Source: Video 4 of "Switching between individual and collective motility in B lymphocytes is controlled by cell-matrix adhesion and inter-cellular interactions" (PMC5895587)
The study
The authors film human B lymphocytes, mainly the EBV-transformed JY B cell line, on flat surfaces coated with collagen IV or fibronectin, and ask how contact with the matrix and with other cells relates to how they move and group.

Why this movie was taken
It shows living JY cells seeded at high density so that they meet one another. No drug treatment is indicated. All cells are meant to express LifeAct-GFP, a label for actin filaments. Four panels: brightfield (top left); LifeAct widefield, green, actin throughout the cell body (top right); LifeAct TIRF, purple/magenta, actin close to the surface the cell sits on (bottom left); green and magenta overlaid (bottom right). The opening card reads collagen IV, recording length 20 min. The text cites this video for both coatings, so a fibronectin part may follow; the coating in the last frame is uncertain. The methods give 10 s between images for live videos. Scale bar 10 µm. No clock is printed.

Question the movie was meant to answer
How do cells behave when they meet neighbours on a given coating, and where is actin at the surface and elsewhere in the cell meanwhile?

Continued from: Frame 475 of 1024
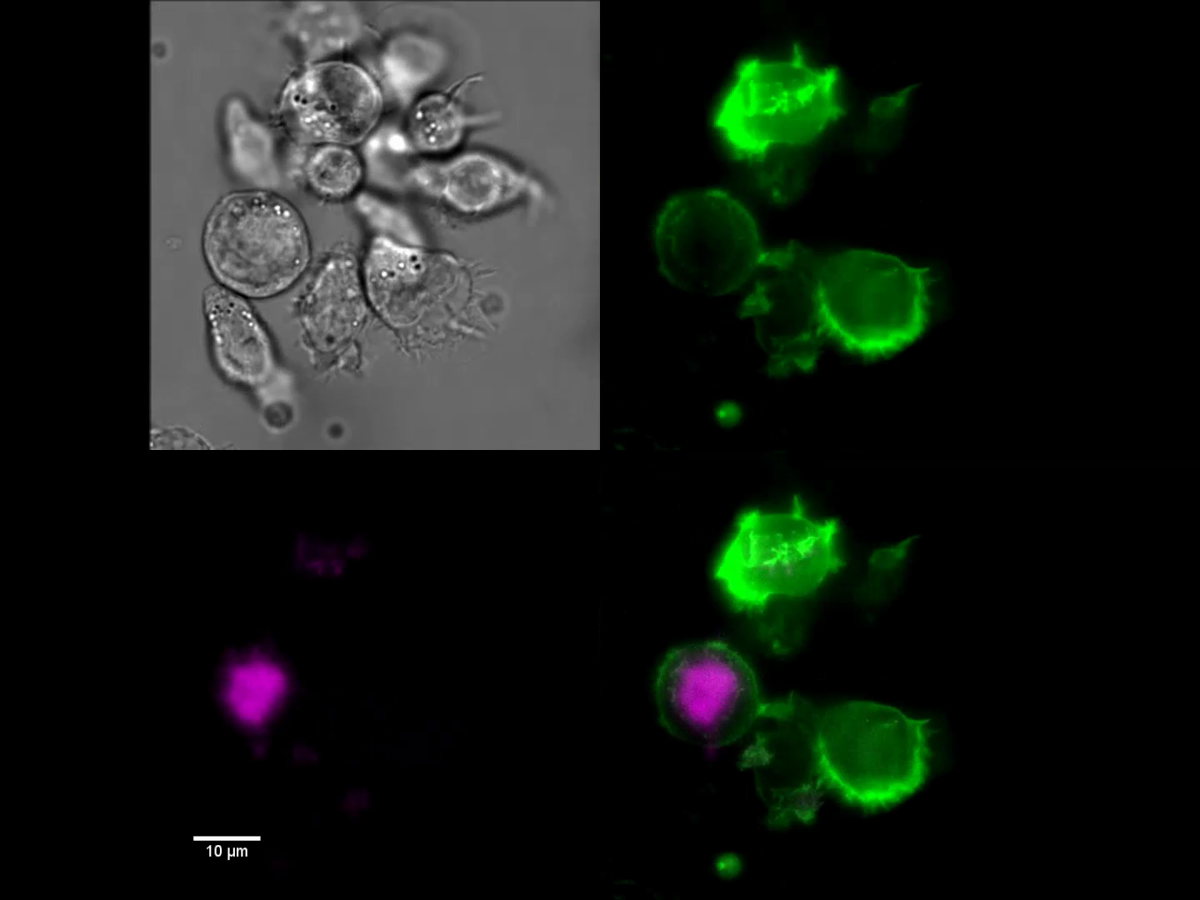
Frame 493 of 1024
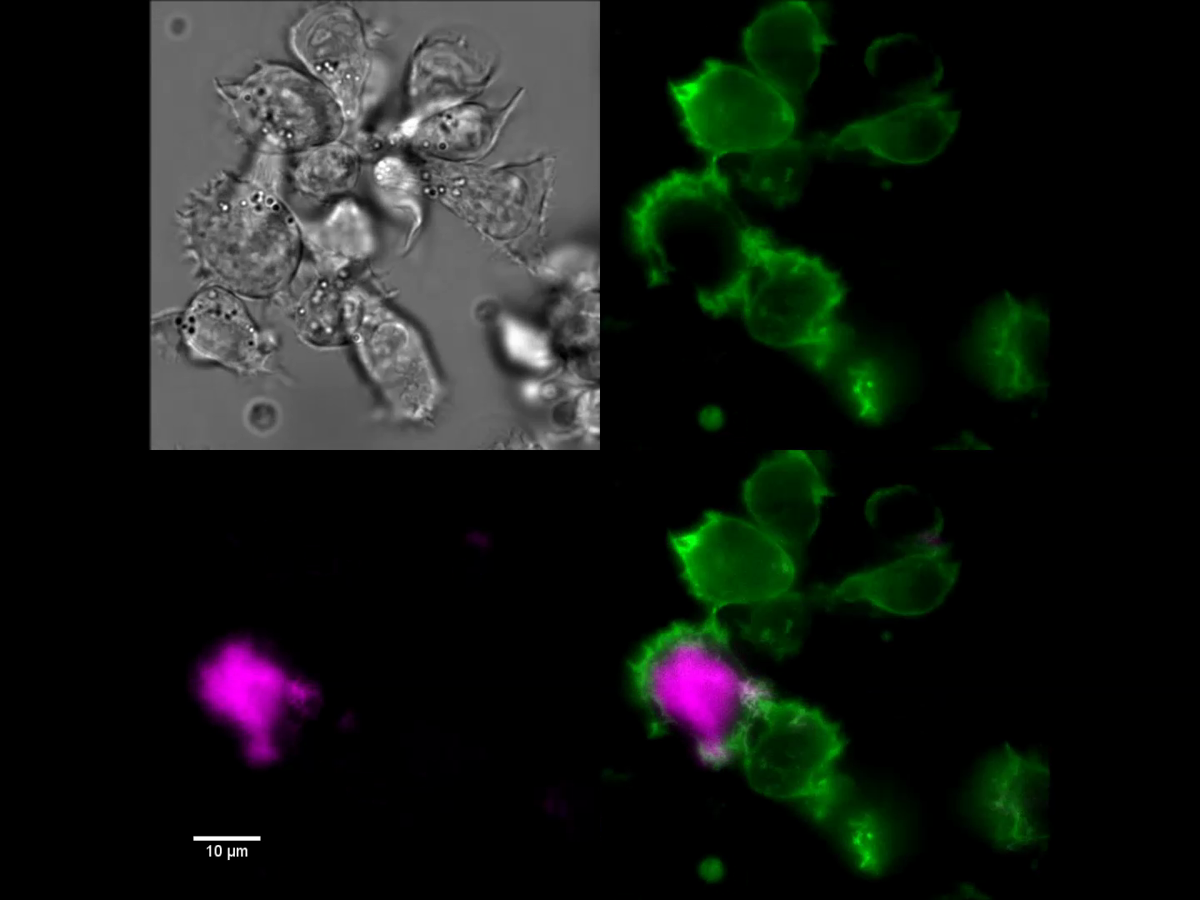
The JY rosette opens outward again, now mostly through cells with little TIRF actin. Around the hub, cells broaden outward while their tapered rears converge; the cell that arrived tail-first joins this pattern, ending with its front outward and its rear toward the hub. This strengthens the case for cell–cell attachment as what organises the group. The strongly labelled cell beside the anchored one stretches away from the hub, then blurs in the fluorescence, so it is probably lifting off the collagen.

The large labelled cell above touches down only briefly. Its faint patches become two clear TIRF spots, which shrink to a thin spike and vanish as its internal actin clears. It ends smooth, with a spiky actin corner facing free space, so its hub-facing polarity did not last. The right-hand labelled cell also makes a transient spot near its front. In both, contact is probably a short probe.

The anchored cell instead repolarises gradually. Its free-facing rim ruffles while its footprint enlarges outward and extends lobes toward its neighbours. Actin assembly at the rim and near the collagen therefore rises together here, although some lobe signal may belong to the adjoining cell.

A second group arrives at the edge with short-lived TIRF patches; whether it will join is unknown.

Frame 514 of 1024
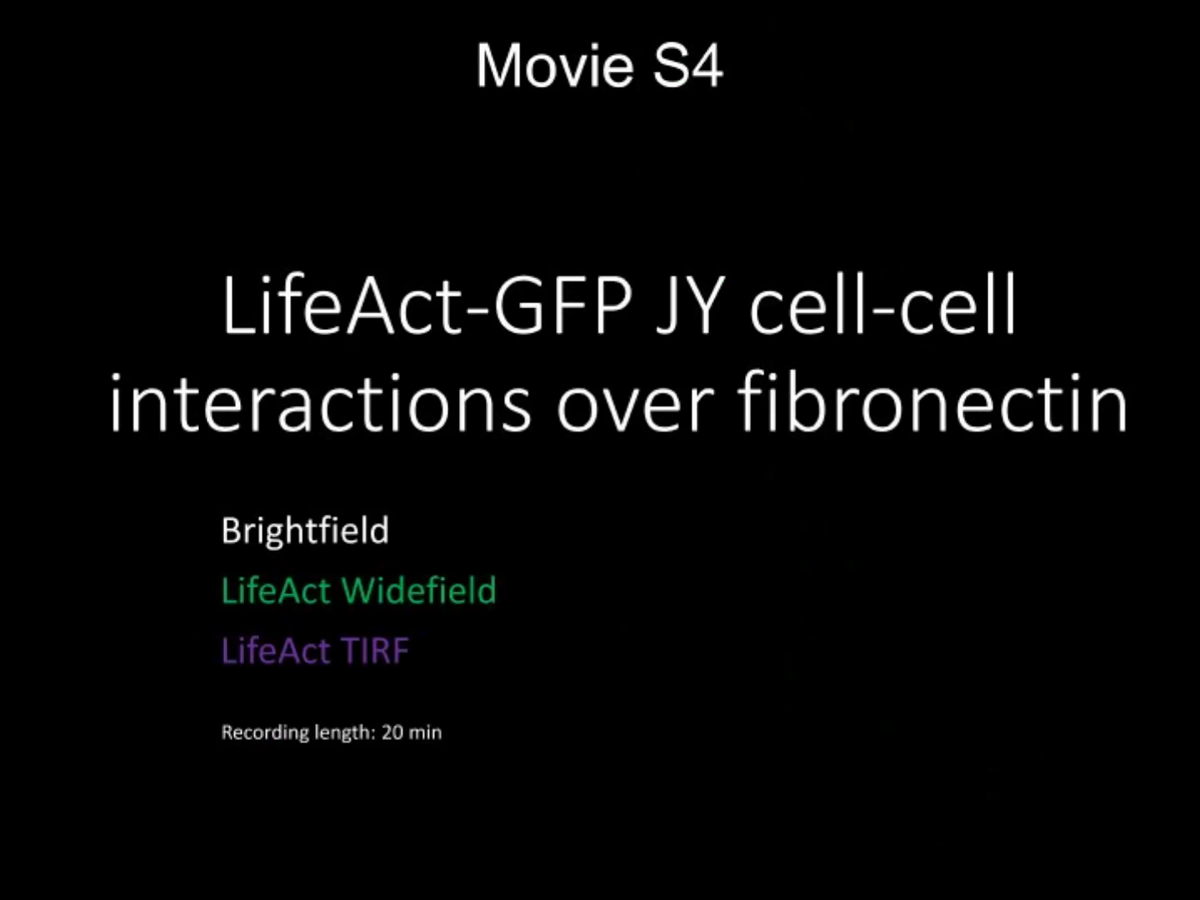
The collagen IV sequence ends with the JY cells still grouped and their shared rears still the main organiser. The anchored cell withdraws the footprint lobes facing its neighbours, leaving a smaller TIRF patch shifted about 2 µm toward free space. Its ruffled actin rim persists on that side, mostly outside the footprint, so losing matrix-near actin on one side does not collapse the opposite front, and the grip itself can creep with it.

The vesicle-rich, weaker-labelled cell beside it stretches from round to spindle-shaped behind spiky protrusions pointing away from the hub, and the large cell above also elongates outward. Both do this without obvious TIRF actin, so their fronts probably extend with little grip. The strongly labelled cell that had stretched outward remains blurred in brightfield below this spindle and fades from the fluorescence, so it is probably raised. The right-hand cell shows only fleeting TIRF spots, consistent with brief probing. The second group has not joined.

The system now changes to fibronectin, which α4β1 and α5β1 integrins classically bind. Lymphocytes often use α4β1, so grip may differ, but no cells are visible yet on this coating.

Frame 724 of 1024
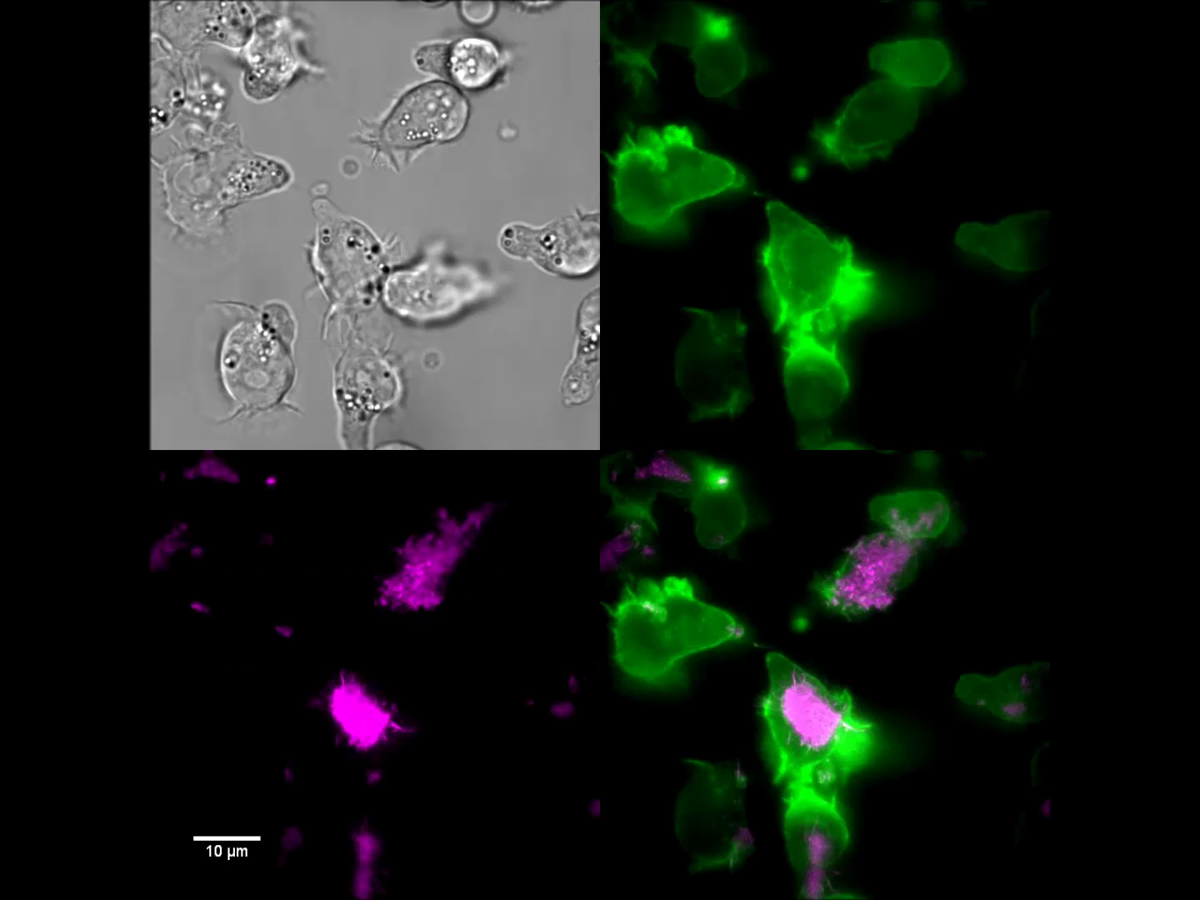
On fibronectin, the JY cells are already polarised and touching in pairs and a short chain rather than around one obvious hub, although a single view cannot show that the coating causes this.

Matrix contact varies sharply between neighbours. The central cell has a dense, spiky TIRF footprint beneath its middle, with actin-rich edges extending well beyond it. In the upper pair, weaker widefield labelling accompanies a broad, mottled footprint, so much of that cortex lies close to the fibronectin. The strongly labelled cell to the left has a ruffled front and a tapered, vesicle-filled rear but only tiny TIRF spots, so its actin is mostly off the matrix.

The cell below pushes a thin, actin-rich front against the central cell, while its TIRF actin lies mainly under its narrow rear; it probably grips behind while probing its neighbour. A fine actin strand between the left and central cells' tips may be a tether left by earlier contact. Movement cannot yet be judged.

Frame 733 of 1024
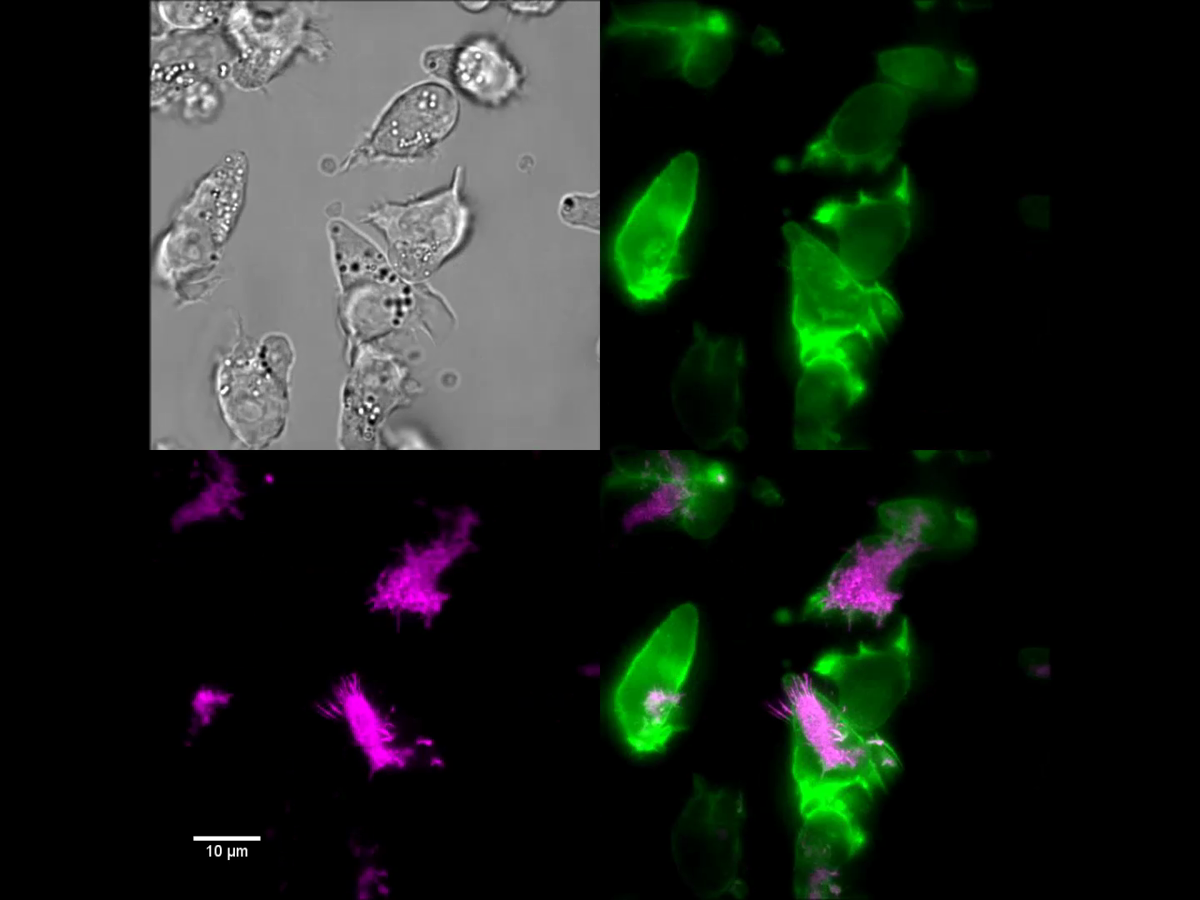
On fibronectin, the strongly labelled JY cell on the left changes course by rebuilding its front while keeping its rear. Its old actin ruffles shrink as a spiky edge grows on another flank. That edge becomes the actin-rich front, and the body swings into a spindle, still trailing its vesicle-filled taper. A TIRF patch forms behind the new front only later, so protrusion precedes appreciable matrix-near actin, as on collagen. The fine strand to the central cell disappears, so any tether was weak.

The central cell's footprint narrows into a stripe as its tapered end draws back. Fine TIRF fibres extend past that flank, probably retraction fibres held by adhesions. Its raised neighbour settles into focus, broadens and sends spiky actin corners away from it while their bodies still touch. It shows no obvious TIRF actin.

The cell below loses much of its rear TIRF signal yet keeps its front against the central cell, so that grip was temporary. The upper pair's broad footprint persists.

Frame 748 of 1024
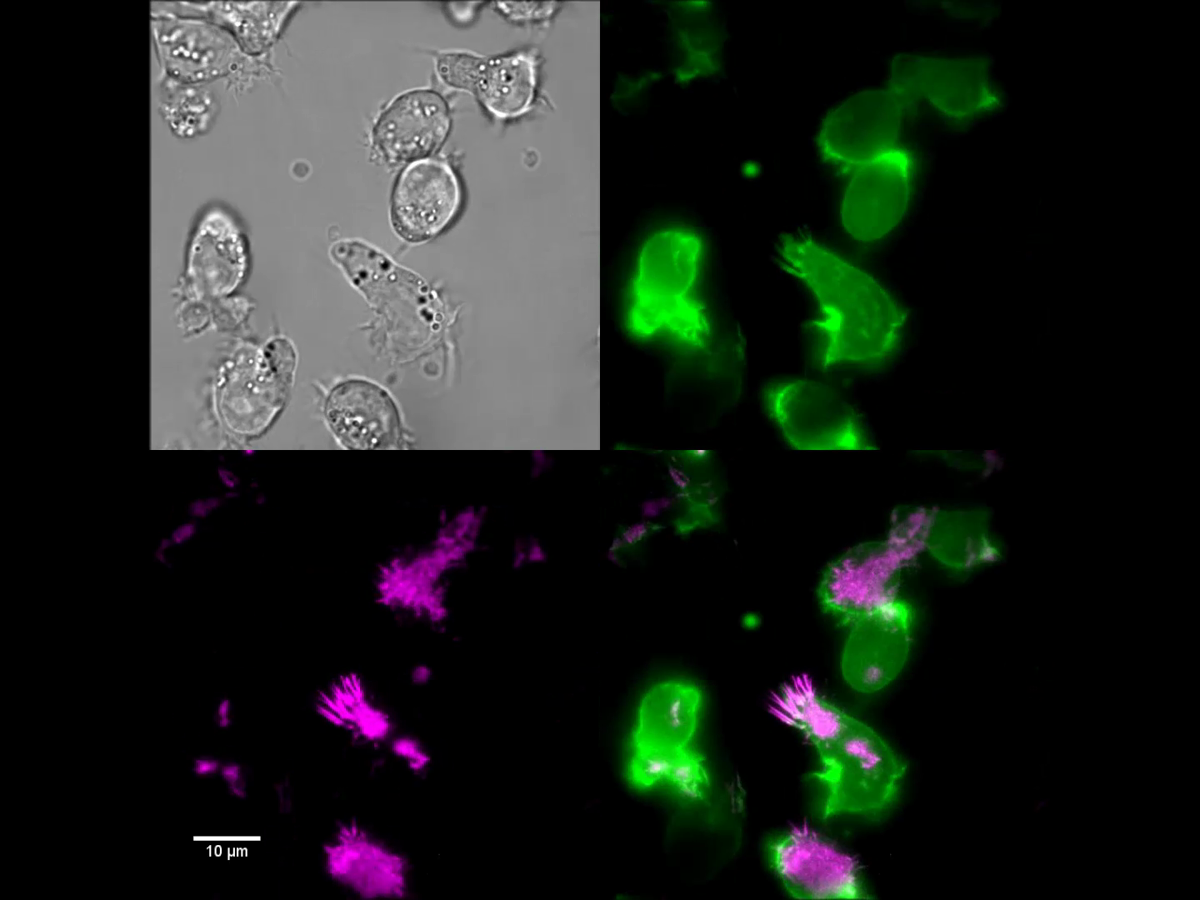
The fibronectin chain breaks and re-forms with new partners, and some of its cells change their grip on the matrix as they do. The cell below pulls its front off the central cell, rounds up with a ruffled rim and gains a dense, spiky TIRF footprint that persists. Actin once pressed against a neighbour may have been redeployed to the fibronectin, though separation and spreading appear too close together to order.

The central cell sweeps out a broad, thin front on its freed side while its tapered rear barely moves. Its footprint splits into a fan of thick rear fibres and a small patch under the body; the fibres' persistence strengthens the idea that adhesions hold them, probably delaying rear release.

Its other neighbour reaches the upper pair, then becomes a smooth oval with actin concentrated at the new contact and one small TIRF spot at the opposite end. The left cell advances behind heavy ruffles toward the weakly labelled cell, its rear shortening over only scattered TIRF spots, so strong matrix-near actin is again unnecessary for movement.

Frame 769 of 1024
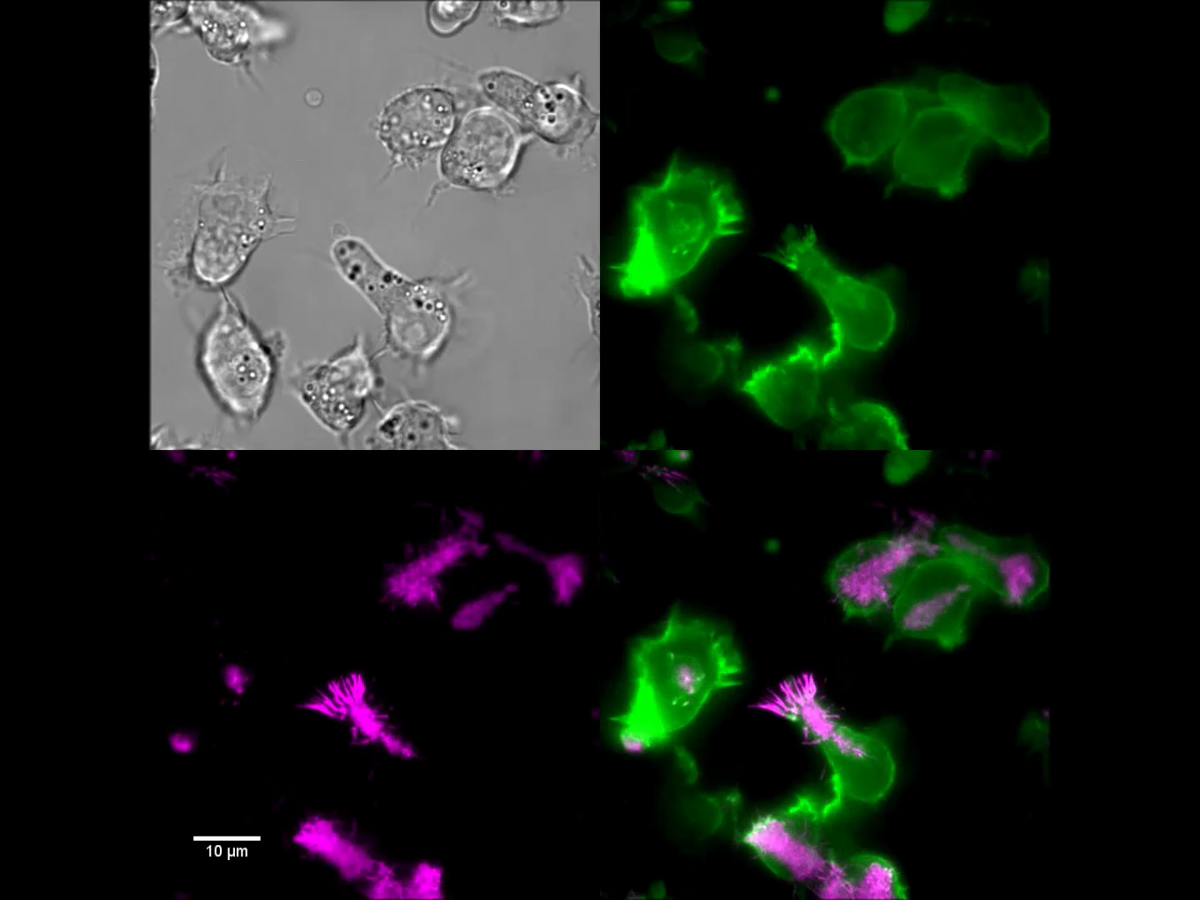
On fibronectin, the strongly labelled JY cell on the left reverses polarity, turning its rounded rear into its front. A small actin corner and TIRF patch appear there first; a broad, spiky front then spreads beyond them, briefly opposing the old ruffles before these collapse into a compact, actin-rich tail. Early matrix contact may have supported the new front, so protrusion does not always precede matrix-near actin. The tail ends near the tapered weakly labelled cell, with thin strands between them, possibly tethers.

The central cell abandons its broad sweep and rounds its leading end, but an actin-rich flank stretches to meet the cell below. The pair's separation was therefore temporary. Its fan of rear fibres hardly moves while its separate TIRF patch merges into a tapering footprint, consistent with durable rear anchorage.

In the upper group, the oval cell settles between two neighbours. Its TIRF spots multiply, then consolidate into an elongated streak as its actin-rich contact cap fades, perhaps because its actin is redistributed from cell contact toward the matrix.

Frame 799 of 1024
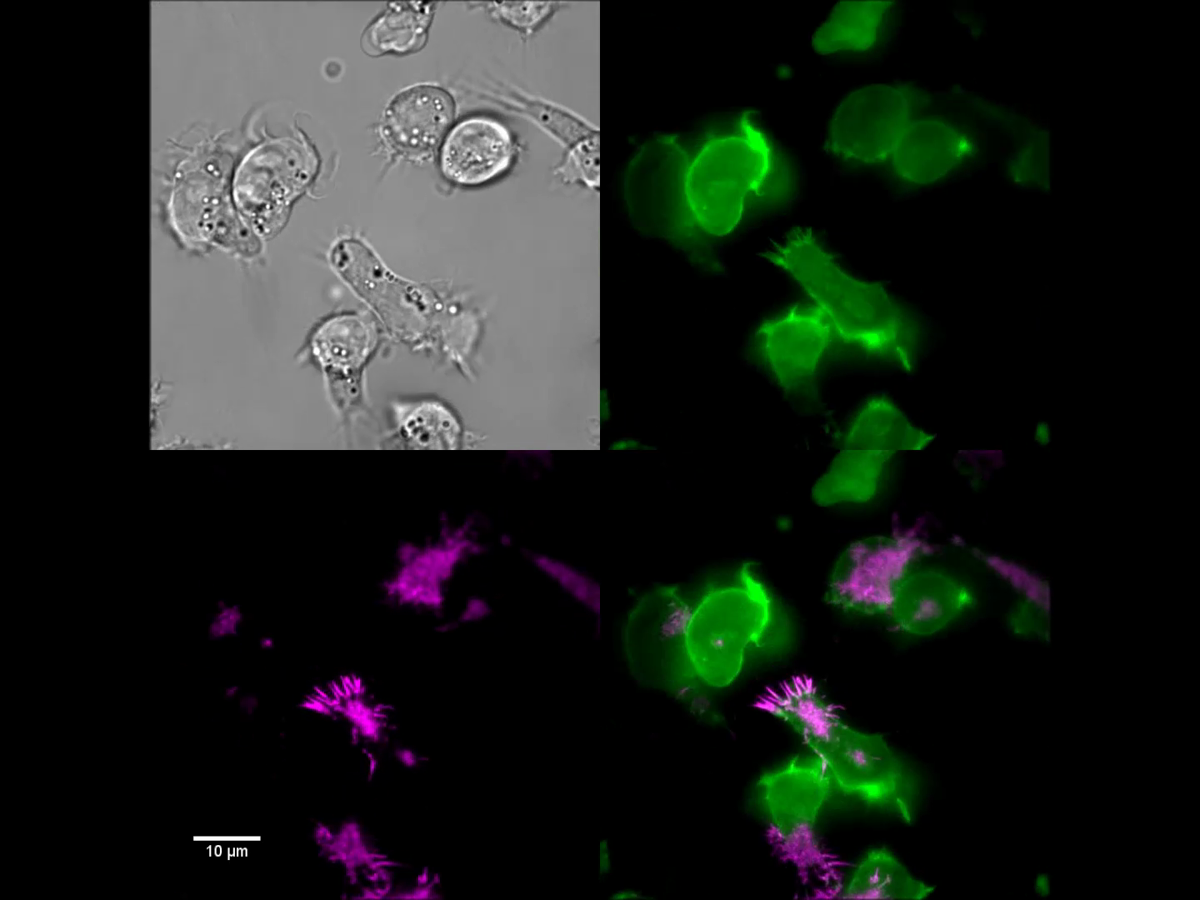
On fibronectin, the strongly labelled JY cell on the left changes direction again and brings its partner with it. Its old actin tail disperses while the TIRF patch under its body briefly enlarges; spiky ruffles then shift around the rim toward the central cell, touch its rear fibres, and turn aside as a crescent. TIRF actin dwindles to a dot. The weakly labelled cell ends pressed to its flank, so the strands between them probably were real tethers, though independent following is possible.

The cell below pushes its front and footprint up to the central cell, then rounds up at the contact as the footprint retreats beneath its narrow rear. The central cell redirects its front away, possibly deflected, and adds a small forward TIRF spot, yet its rear fan still holds.

In the upper group, one neighbour leaves on a long TIRF-visible tail. The oval cell rounds, its streak shrinks, and actin builds toward the departed neighbour: its shift toward the matrix was temporary.

